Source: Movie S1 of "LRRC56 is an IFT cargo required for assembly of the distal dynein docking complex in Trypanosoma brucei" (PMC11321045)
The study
The authors ask what LRRC56, a protein conserved in organisms with motile cilia built by intraflagellar transport (IFT), does in the flagellum of this protist. They use fluorescent tagging at the endogenous genes, gene knockout, RNAi and live imaging.

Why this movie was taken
It is part of the live imaging of LRRC56 alongside a classic IFT marker. One live cell with a single flagellum, otherwise wild type, carries both tagged proteins. Three panels are stacked: top, tdT::IFT81 (IFT marker) in greyscale; middle, mNG::LRRC56 in greyscale; bottom, the merge, with IFT81 magenta and LRRC56 green. Both colours were recorded simultaneously on a spinning-disk confocal microscope at 27°C. The methods give 100 ms exposure per frame and 15 s sequences; no clock is printed, and the file's 109 frames do not confirm its exact time span. Scale bar 3 µm.

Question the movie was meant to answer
Where are LRRC56 and IFT81 in the flagellum, does either signal move, and how do the two signals relate to each other over time?

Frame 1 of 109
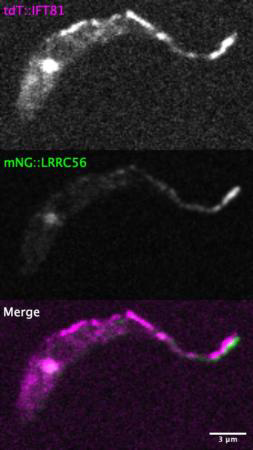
Intraflagellar transport (IFT) supplies the trypanosome flagellum by carrying cargo on protein trains along the axoneme. In other work, kinesin-2 drives these trains from the base to the tip, where they are remodelled, and dynein returns them. IFT81 belongs to the IFT-B complex and so marks the trains. LRRC56 has been linked to dynein arm assembly, which powers beating. The movie asks whether LRRC56 rides these trains or occupies its own site.

In this cell, IFT81 forms a bright pool toward the cell's posterior, probably at the flagellar base, where trains are known to assemble. Elongated IFT81 segments are spaced along the flagellum, as expected of separate trains, with another accumulation at the distal end. Weaker IFT81 in the cell body suggests a cytoplasmic reserve.

LRRC56 is distributed differently: it is strongest over roughly the last 2 µm of the flagellum, continues faintly along the shaft, and has a modest pool at the base. The proteins thus share the base and the distal region, but the brightest proximal IFT81 segments carry little LRRC56. The LRRC56 fringe at the tip may partly reflect a small offset between channels, since other landmarks are shifted too. A still frame cannot show direction, so whether either protein is moving remains open.

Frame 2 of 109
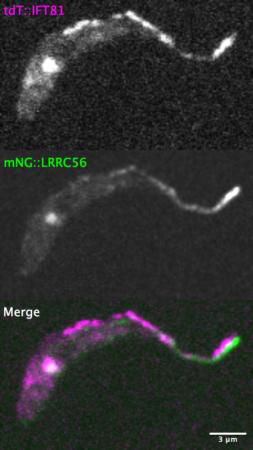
IFT trains appear to be advancing toward the flagellar tip. The IFT81 segment alongside the cell body and the bright one further out along the flagellum each lie about 0.3–0.4 µm more distally, while the flagellum's bends hold their place, so beating does not explain the shift. If the 109 frames span the stated 15 s, this is roughly 2–3 µm/s, near the anterograde speeds reported for *T. brucei* and so probably kinesin-2-driven. One interval makes this provisional. The IFT81 pool at the base stays put, as expected of a reserve that feeds trains.

LRRC56 looks brighter everywhere, but the empty background rises too, so this is a change in signal level or display, not protein arriving within a fraction of a second. Its pattern persists: strongest in the distal 2 µm, with a basal pool and a weak, beaded shaft signal. No LRRC56 bead can yet be followed with a train, so co-transport remains open.

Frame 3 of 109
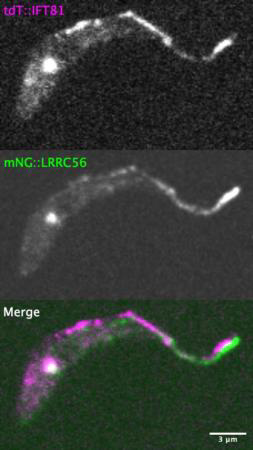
IFT81 trains probably continue toward the flagellar tip. The dense front of the train beyond the cell body lies roughly 0.4–0.5 µm farther out, a step similar to the last one, while the bends hold still. Two consistent steps strengthen the case for anterograde transport. IFT81 alongside the cell body has also redistributed into a bright segment with a separate spot ahead, but its exact displacement is ambiguous. Nearer the tip, the weak IFT81 signal is now interrupted by a short gap; trains moving in either direction could produce this.

LRRC56 behaves differently over this interval: its beads at the bend near the anterior end of the cell body stay within about 0.1 µm while IFT81 shifts. Some LRRC56 may therefore be anchored or paused, though one step cannot exclude transport elsewhere. Its distal enrichment and basal pool persist. The further brightening again accompanies a higher background, so it does not show recruitment.

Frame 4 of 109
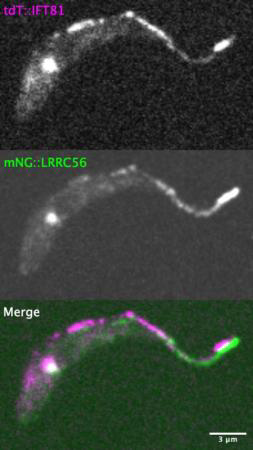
IFT81 trains alongside the cell body are probably still moving toward the flagellar tip. The leading edge of the bright segment and the small spot ahead of it have both advanced about 0.3–0.4 µm, and IFT81 just behind the anterior bend has shortened from its rear, as if a train's tail were passing the bend. The segment's rear barely shifts, so it may contain overlapping trains or a paused one. Beyond the bend, the dense train thins at its front but keeps going: a weaker IFT81 spot now leads it, about 0.5 µm farther out. The train is therefore probably drawing out as it travels rather than stopping.

LRRC56 beside the bend again stays within about 0.1 µm while nearby IFT81 shifts. This strengthens the idea that some LRRC56 is anchored or slow relative to the trains, though faint moving copies could escape detection. Its distal enrichment also persists, but that signal is at the display ceiling, so only its length, not its amount, can be judged.

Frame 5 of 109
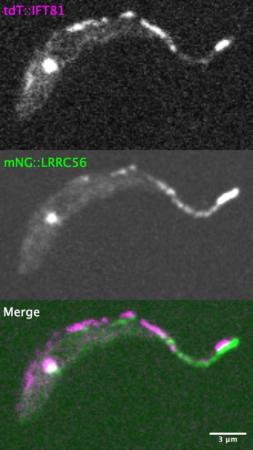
IFT81 beyond the anterior bend is still being carried toward the tip. The near-continuous signal at the bend has split: the segment beyond it now starts roughly 0.5 µm farther out, leaving a gap, and its leading spot has brightened. The small spot ahead of the segment alongside the cell body also advances, by about 0.2–0.3 µm, while that segment's rear again hardly moves, as if IFT81 were stretching out from a slower or paused portion.

Just behind the bend, IFT81 now extends farther back toward the base. A faint spot had been approaching there over the two previous intervals at roughly 0.5 µm per frame, so the arrival of a small anterograde train can explain this without a returning one. A spot at the bend itself stays in place as material passes, which suggests that some IFT81 lingers at this site.

LRRC56 beads on both sides of this changing IFT81 remain in place for another interval, favouring a largely anchored or slow pool. The LRRC56 patch at the tip keeps its length.

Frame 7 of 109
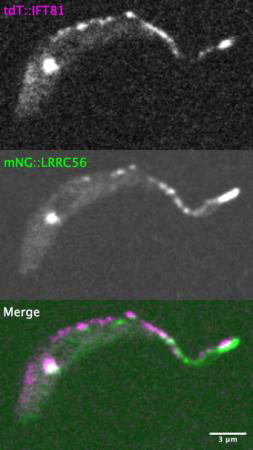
IFT81 probably keeps moving toward the tip, but part of the free flagellum now moves too. The IFT81 front beyond the anterior bend advances about 0.5 µm over two frames along a shaft whose nearby LRRC56 beads hold their place, so transport explains that step better than bending. Farther out, the LRRC56-marked shaft shows the next bend sharpening and shifting toward the cell body. This fits the tip-to-base bend propagation known in trypanosomes, though the shift is too small to call a full beat, and IFT81 displacements there cannot be read directly as transport.

A gap in IFT81 opens across this bend while LRRC56 remains continuous, so the shaft is probably still in focus and locally poor in trains. Alongside the cell body, IFT81 breaks into beads, and more appear closer to the base; a following train, returning material or fainter IFT81 entering focus could explain them.

LRRC56 beads on the steadier shaft and its distal enrichment persist, further supporting a largely anchored or slow pool.

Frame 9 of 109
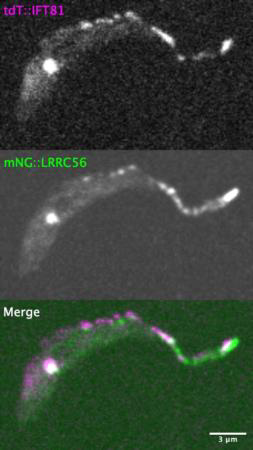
IFT81 trains are still travelling toward the tip, now past fixed LRRC56 sites. Beyond the anterior bend, the rear of the bright segment clears about 0.9 µm of shaft over two frames. Its front pinches off as a separate spot, advancing about 0.3–0.4 µm per frame. LRRC56 beads on the same stretch stay within about 0.1 µm, so neither bending nor whole-cell drift explains this, and most detectable LRRC56 there is not riding that train. Alongside the cell body, the brightest IFT81 bead advances more slowly, about 0.2 µm per frame, while IFT81 at the anterior bend stays but dims, perhaps a paused remnant or overlapping trains.

On the tip side of the gap, the edge of faint IFT81 moves about 0.5 µm toward the base, mostly in the second step. Retrograde transport is possible, but the distal flagellum also changes curvature, so this is weak evidence. LRRC56 remains enriched at the tip; the modest reshaping of both tip signals probably reflects that bending rather than exchange.

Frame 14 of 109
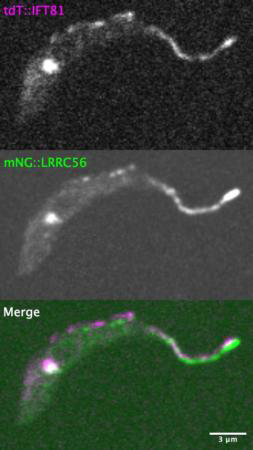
An IFT81 train crosses the bend in the free flagellum and refills the shaft that had been poor in trains. The spot just short of that gap travels about 1.8 µm toward the tip over five frames, a steady 0.3–0.4 µm per frame. The bend only opens slightly, so anterograde transport explains most of this. The retrograde reading of the faint material beyond the gap gains no support.

Behind the spot, the dense IFT81 segment dims and lengthens into an almost even line, while LRRC56 on the same shaft stays sharp. The train has therefore probably spread out or merged with following material rather than left focus. Alongside the cell body, the brightest IFT81 bead keeps its slower pace, about 0.2 µm per frame, and new beads lie closer to the base, perhaps later trains.

LRRC56 beads near the anterior bend and along the shaft hold their places as IFT81 moves past, and distal LRRC56 neither grows nor shrinks clearly. Most detectable LRRC56 thus appears anchored, though a faint travelling fraction remains possible.

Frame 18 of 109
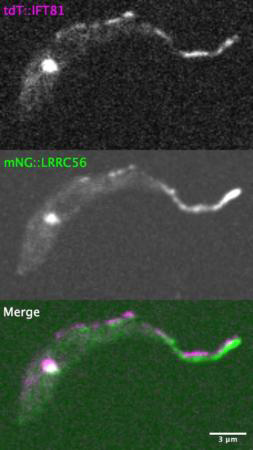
An IFT81 train gathers in the distal bend while the one ahead reaches IFT81 near the tip. The leading spot keeps advancing 0.3–0.4 µm per frame until it joins the distal signal and can no longer be separated. Behind it, part of the previously almost even line resolves into a bright segment roughly 2 µm long, and its rear clears the lower descending shaft. Its front advances less evenly than its rear in the last step, so following IFT81 may be catching up. This weakens the idea that the train had irreversibly spread; successive trains were probably overlapping.

Another IFT81 segment now lies partway down the descending shaft, about 3 µm past the anterior bend. It slows as it nears a site where LRRC56 forms its brightest fixed bead on the shaft.

LRRC56 remains on the shaft IFT81 has left, again favouring an anchored pool. However, LRRC56 just behind the tip patch grows brighter over this interval, as IFT81 moves in from the bend. A small travelling load would explain this, although the LRRC56 peak in the bend itself holds still over the last step. The tip patch shows no clear loss.

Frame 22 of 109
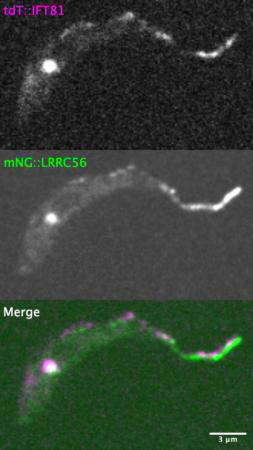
An IFT81 train is being delivered into the tip region, emptying the shaft behind it. Its front closes the gap to the distal IFT81 by about frame 21. Its rear clears about 1.2 µm of shaft over the last three frames, 0.3–0.4 µm per frame, with only faint IFT81 trailing. LRRC56 still lines that cleared stretch and bending changes little, so transport explains the clearing better than loss of focus. Anterograde trains are known to be remodelled at the tip, but no returning train can be distinguished here.

Partway down the descending shaft, the next IFT81 segment lingers, its front hardly gaining in four frames. It stands beside the brightest fixed LRRC56 bead on the shaft, so a pause there, or replacement by overlapping trains, is possible. IFT81 also persists as a standing spot at the anterior bend while the segment behind it fades.

LRRC56 is not wholly static. Just behind the tip patch it brightens further as the train's front arrives. This fits delivery of a small load over a larger anchored pool. A second bead also brightens beside the lingering segment, but it does not travel.

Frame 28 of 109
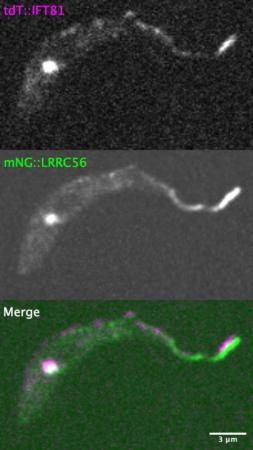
The IFT81 train at the distal bend finishes moving into the tip region. Its rear advances about 1.8 µm over six frames, a steady 0.3 µm per frame, while its distal end stays put. The train is therefore compacting into the last 2 µm or so, as expected if anterograde trains stop and are remodelled there. Behind it, the segment that had lingered on the descending shaft is released: two faint IFT81 spots enter the emptied bend and advance 0.25–0.3 µm per frame, so this material is outbound, not returning. A fresh segment follows from the anterior bend, so departures continue.

LRRC56 changes in step with these trains. Beads behind the anterior bend and on the shaft hold their places, supporting anchoring. However, LRRC56 just behind the tip dims again once the IFT81 rear has passed, a narrow gap opens in the distal bend, and the bead that brightened beside the lingering segment fades as that IFT81 leaves. A small mobile LRRC56 fraction explains all three better than a focus change, because the shaft keeps its shape and neighbouring beads stay sharp. No single LRRC56 spot is followed, so this remains probable rather than proven.

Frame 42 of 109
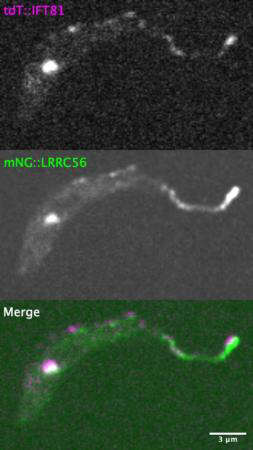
A second IFT81 train is delivered down the free flagellum, slowly this time. The segment beyond the anterior bend advances only about 0.2 µm per frame, its rear clearing roughly 2.4 µm of shaft before it enters the descending part. Ahead of it, a small spot crosses the distal bend toward the tip at 0.3–0.4 µm per frame, so at least part of the faint IFT81 there was anterograde. At the tip, IFT81 quickly compacts to about 1 µm; remodelling or departure could explain this, but no returning train is resolved.

LRRC56 now gives the strongest hint of a mobile fraction. Its weak signal beyond the anterior bend retreats from the rear roughly with the slow IFT81 train, and the gap at the distal bend refills as the small spot crosses. Co-transport is plausible, but focus changes or bleed-through remain possible. LRRC56 beads behind the anterior bend hold still, and LRRC56 stays enriched at the tip, so an anchored pool still dominates.

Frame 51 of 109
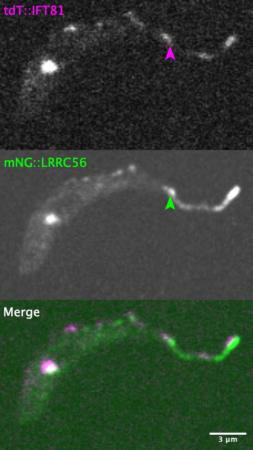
The paired arrowheads pick out a small IFT train, but the clearer LRRC56 movement accompanies the train ahead of it. The marked IFT81 segment was already about 1.2 µm past the anterior bend and travels about 2.4 µm farther down the descending shaft in nine frames, 0.25–0.3 µm per frame. LRRC56 on the upper part of its path stays dim as it passes. The bright LRRC56 spot it then reaches is a bead that keeps its position and was already brightening before the train arrived. So far, the marked run shows IFT81 transport more securely than LRRC56 transport.

The earlier train meanwhile crosses the distal bend at about 0.25 µm per frame. A weak LRRC56 rise shifts along with it, from the foot of the shaft at about frame 44 to the middle of the bend by about frame 48 and the approach to the tip by frame 51, and LRRC56 is lower behind it. A small load carried by this train would explain the sequence; it is too faint to follow as one sharp spot.

Alongside the cell body, a fresh IFT81 segment replaces the previous one, consistent with continuing departures. The LRRC56 bead at the anterior bend and the distal enrichment hold still, so any travelling fraction coexists with a larger anchored pool.

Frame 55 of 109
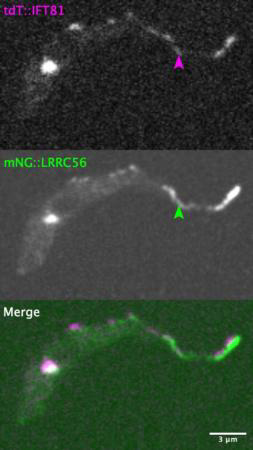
An IFT81 train is delivered from the distal bend into the tip accumulation, and LRRC56 changes with it. The earlier slow train moves about 1.2 µm to join the tip. As it leaves, LRRC56 in the middle of that bend falls to near background and LRRC56 just behind the tip brightens. This repeats the sequence seen when an earlier train arrived, making delivery of a small LRRC56 load more likely than a chance focus change.

The arrowhead-marked train continues down the free flagellum. Its front advances about 1.3 µm in four frames, near 0.3 µm per frame, thinning to a faint strand, while IFT81 following from the anterior bend closes up behind it. LRRC56 beneath it extends only slightly beyond its bright bead as the train passes; the bead itself stays in place, and LRRC56 farther along does not rise when the IFT81 front gets there. The marked train therefore carries at most a faint load on this stretch.

LRRC56 at the anterior bend holds still, so the anchored pool persists.

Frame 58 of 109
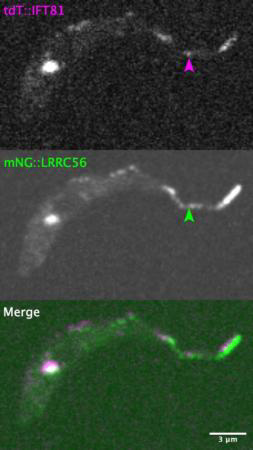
The IFT train under the arrowheads has carried a small leading fragment around into the distal bend. This IFT81 spot advances about 0.8 µm in three frames, keeping its 0.25–0.3 µm per frame pace, and separates from the denser segment behind, whose rear also moves toward the tip. The faint leading strand was therefore probably a distinct small train, or a piece shed from a larger one.

LRRC56 divides less cleanly. A weak bead lies near the IFT81 spot in the bend, and the connecting signal on the lower descending shaft thins, consistent with a small load moving on. Yet the brighter LRRC56 stays high on that shaft, just ahead of the following IFT81, so the earlier lengthening was not wholesale movement, and fixed beads changing brightness remain possible.

At the tip, the IFT81 rear draws in by about 0.4 µm, compacting again after delivery, while LRRC56 remains strongly enriched. Alongside the cell body, IFT81 elongates forward and dims, so the next train may be spreading out.

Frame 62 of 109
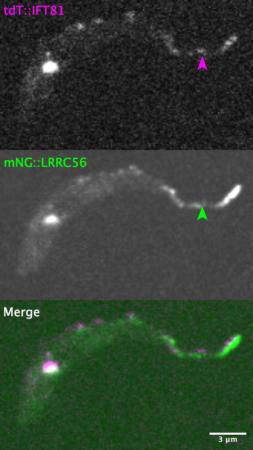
The small IFT train carries on across the distal bend, but the LRRC56 seen beside it does not keep up. The IFT81 spot advances about 1.1 µm in four frames, an even 0.25–0.3 µm per frame with no pause. A weak LRRC56 patch, absent before the train came, sits under it at about frames 58–60 and then stays in the middle of the bend as IFT81 moves about half a micrometre past. LRRC56 may have been carried briefly and released, or a fixed site may have brightened.

The following train stretches as it descends: its front moves about 1.5 µm, some IFT81 holds near the fixed LRRC56 bead, and IFT81 dims into two loose parts. That LRRC56 bead fades slightly but keeps its place.

Alongside the cell body, the elongated IFT81 resolves into two spots. The leading one moves about 0.3–0.4 µm per frame, while the trailing one stays put. At the anterior bend, an LRRC56 spot appears just beyond the fixed bead, together with faint IFT81 emerging there. This pair may be a new co-transport event, since the shaft there holds no fixed bead; its movement is not yet clear. Distal LRRC56 remains strongly enriched.

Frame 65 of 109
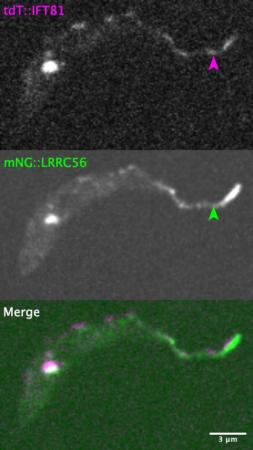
A faint LRRC56 spot now moves away from the anterior bend with a faint IFT81 spot, the most direct co-transport so far. IFT81 advances about 0.3 µm per frame from the bend onto the descending shaft, and LRRC56 leaves its position just beyond the bend and shifts tipward at a similar pace, slightly ahead. The shaft here was dark in LRRC56, so fixed beads brightening in turn are a poor explanation. The signal is weak and has covered only about 1 µm.

The small IFT train meanwhile finishes crossing the distal bend and comes up behind the tip region, advancing about 0.9 µm in three frames, still near 0.3 µm per frame. LRRC56 does not rise along this last stretch, so whatever accompanied the train earlier was probably left in the bend or is too faint to see.

The following train's front moves to the foot of the descending shaft, while IFT81 persists at its rear, so it is stretching or being joined by later material. LRRC56 brightens at that foot and its bead higher up stays fixed.

Alongside the cell body, the leading IFT81 spot advances about 0.9 µm, whereas the trailing one holds its place, perhaps a standing accumulation.

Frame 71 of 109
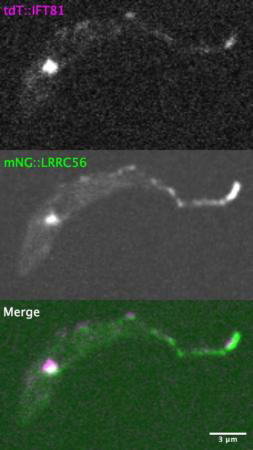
A faint LRRC56 spot rides about 1.6 µm down the descending shaft and is then left behind by its IFT81. The pair keeps about 0.3 µm per frame until roughly frame 69. LRRC56 then stops and brightens as a bead on a stretch that had been dim, while the faint IFT81 goes on. This looks like a short ride followed by unloading, though LRRC56 spreading from the next fixed bead toward the base also helps fill that stretch.

The small IFT train delivers its IFT81 to the tip region, ending the run that the arrowheads followed to frame 66. Its spot merges with the tip IFT81, which shortens over about four frames to a compact patch of roughly 1 µm. Rapid remodelling or unloading would fit, but the tip also bends more sharply and no returning train is resolved.

The following train clears the foot of the descending shaft and crosses the distal bend, advancing about 1.8 µm in six frames while dimming. LRRC56 beneath stays sharp, so most of it does not leave with IFT81.

Alongside the cell body, the leading IFT81 spot reaches the anterior bend and merges with the standing spot there, so its last steps cannot be read separately. The trailing one barely moves. Distal LRRC56 remains strong.

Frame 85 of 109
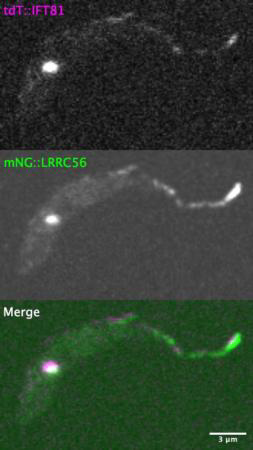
Two IFT81 trains follow each other along the flagellum. The first passes the anterior bend with little delay: it emerges by about frame 73, leaving the standing spot behind, and travels nearly 5 µm to the foot of the descending shaft at 0.3–0.4 µm per frame, staying compact. The earlier merging at the bend was therefore mostly overlap, not a halt. Alongside the cell body, a later segment moves up behind it, its rear clearing more than 2 µm at about 0.2–0.25 µm per frame.

The previous train has meanwhile joined the tip, where IFT81 compacts by about frame 79. Remodelling is likely, but no returning train is resolved. The LRRC56 tip patch reaches about 0.7 µm farther back around frames 75–81, as that train arrives, and draws in again by frame 83. A delivered load would fit, although the tip is also changing its bend.

LRRC56 on the descending shaft hardly brightens as the compact train passes, and its brightest beads remain high on the shaft. That overlap is therefore a train crossing anchored LRRC56. LRRC56 behind the anterior bend becomes more continuous beside the incoming segment, which could be delivery or refocusing.

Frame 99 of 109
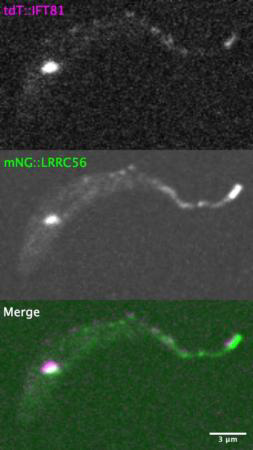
The leading IFT81 train completes its run without a visible LRRC56 load, and the next one comes round the anterior bend. The leading spot crosses the distal bend at a steady 0.3 µm per frame, covering about 3 µm by frame 94, then merges with the tip IFT81. By frame 99 the tip IFT81 has compacted to about 1 µm, repeating the sequence seen after earlier deliveries and again favouring rapid remodelling. No returning train is resolved. LRRC56 along this path does not rise as the bright spot passes, whereas it rose with a comparably bright earlier train. Trains therefore probably differ in how much LRRC56 they carry, and leakage of the IFT81 signal into the LRRC56 channel is not a sufficient explanation for the earlier rises.

Behind it, the segment alongside the cell body moves onto the descending shaft, stretching into a loose string of spots while one spot stays at the bend.

Elsewhere LRRC56 again shows two behaviours. Beads behind the anterior bend hold still after IFT81 leaves, so an anchored pool is clear there. Meanwhile LRRC56 beyond that bend fills in as IFT81 arrives; a small load or slight refocusing could do this. The LRRC56 patch at the tip shortens slightly, perhaps through tilting.

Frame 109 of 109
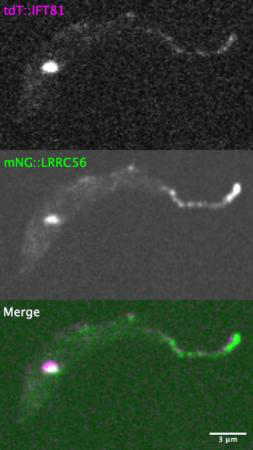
The last IFT81 train spreads through the distal bend instead of arriving as one compact spot. The loose string on the descending shaft extends along the bend until beaded IFT81 reaches the tip signal by frame 109, at roughly 0.3 µm per frame if one front is responsible. Tip IFT81 becomes longer and weaker rather than compact; overlap with arriving material is likely, and returning material or bleaching could contribute. The movie ends before any recompaction.

LRRC56 leaves the shaft just beyond the anterior bend sparse again, while signal lower down sharpens into beads and the distal bend becomes more evenly beaded. The tip patch also tapers farther back. A small load carried forward fits, but this shaft bends slightly, so refocusing also remains possible.

The bead at the anterior bend stays fixed. Overall, IFT81 shows repeated anterograde runs, whereas LRRC56 is mainly stationary and tip-enriched, with probable but limited co-transport. Retrograde movement of either protein is never clearly resolved.

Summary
IFT trains carry material from the flagellar base to the tip, where other work shows they are remodelled and sent back. Times here assume that the 109 frames span 15 s. IFT81 keeps a bright basal pool while trains repeatedly run tipward, mostly at 0.2–0.35 µm per frame (about 1.5–2.5 µm/s), in line with the 2.5 µm/s reported for anterograde IFT in this species (PMC4003483). A bright train compacts at the tip by frame 28 (about 3.7 s). Others arrive by about frames 57 (8 s), 67 (9 s), 76 (10.5 s) and 98 (13.5 s), and the last material is strung along the distal bend at the end. Trains overlap, stretch and split, and IFT81 also stands at a few fixed places. Later trains look dimmer partly because IFT81 bleaches.

LRRC56 behaves differently. It stays concentrated in the distal 2 µm or so, with a basal pool and shaft beads that hold still as IFT81 passes. Weaker LRRC56 rises and falls accompany some trains, showing a small travelling load. Bending stays slight, so it explains little of this movement.

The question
Both proteins occupy the base, shaft and distal region, but LRRC56 is much more tip-enriched (frames 1, 7, 28). IFT81 clearly moves tipward throughout. Most detectable LRRC56 stays in place.

Some LRRC56 probably moves with IFT trains, in short and unequal rides. A faint LRRC56 spot leaves the anterior bend with faint IFT81 and travels about 1.6 µm before stopping (frames 61–69). LRRC56 also rises and falls in the distal bend with the trains of frames 15–28 and 39–57, and brightens just behind the tip as they arrive. The arrowhead-marked train (frames 45–66) is weaker evidence: its bright LRRC56 spot is a fixed bead, and a later patch stays behind in the bend. An equally distinct train in frames 72–99 shows no LRRC56 rise, so leakage between channels does not explain the others, and not every train carries a detectable load. Retrograde transport is not resolved for either protein.

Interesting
First, the distal LRRC56 patch persists as several trains arrive and briefly extends backward at some arrivals (frames 21–31, 55–57, 75–81). It may bind a recently built part of the axoneme, perhaps where dynein arms are still being added; in frog multiciliated cells, loss of Lrrc56 depletes outer dynein arms from the distal axoneme (PMC12755065). The position is clear, the function is a guess, and the patch is too bright for its display to show gain or loss. Photobleaching it would measure turnover, and comparing growing with mature flagella would test the link to assembly.

Second, tip IFT81 repeatedly shortens to about 1 µm after deliveries (frames 28–31, 67–71, 75–79, 95–99). This could be train remodelling or departure of IFT81. The pattern is fairly secure, though tip tilting contributes. Photoactivating IFT81 at the tip, or depleting the retrograde dynein, would separate these.

Third, IFT81 stands at three places while trains pass: alongside the cell body, at the anterior bend and partway down the free shaft. Each coincides with a fixed LRRC56 bead, although other LRRC56 beads have no lasting IFT81. These could be docking or unloading sites, or places where the flagellum turns along the line of sight and both signals pile up. Confidence in the coincidence is moderate. Imaging many cells, in three dimensions, would show whether the sites recur away from bends.

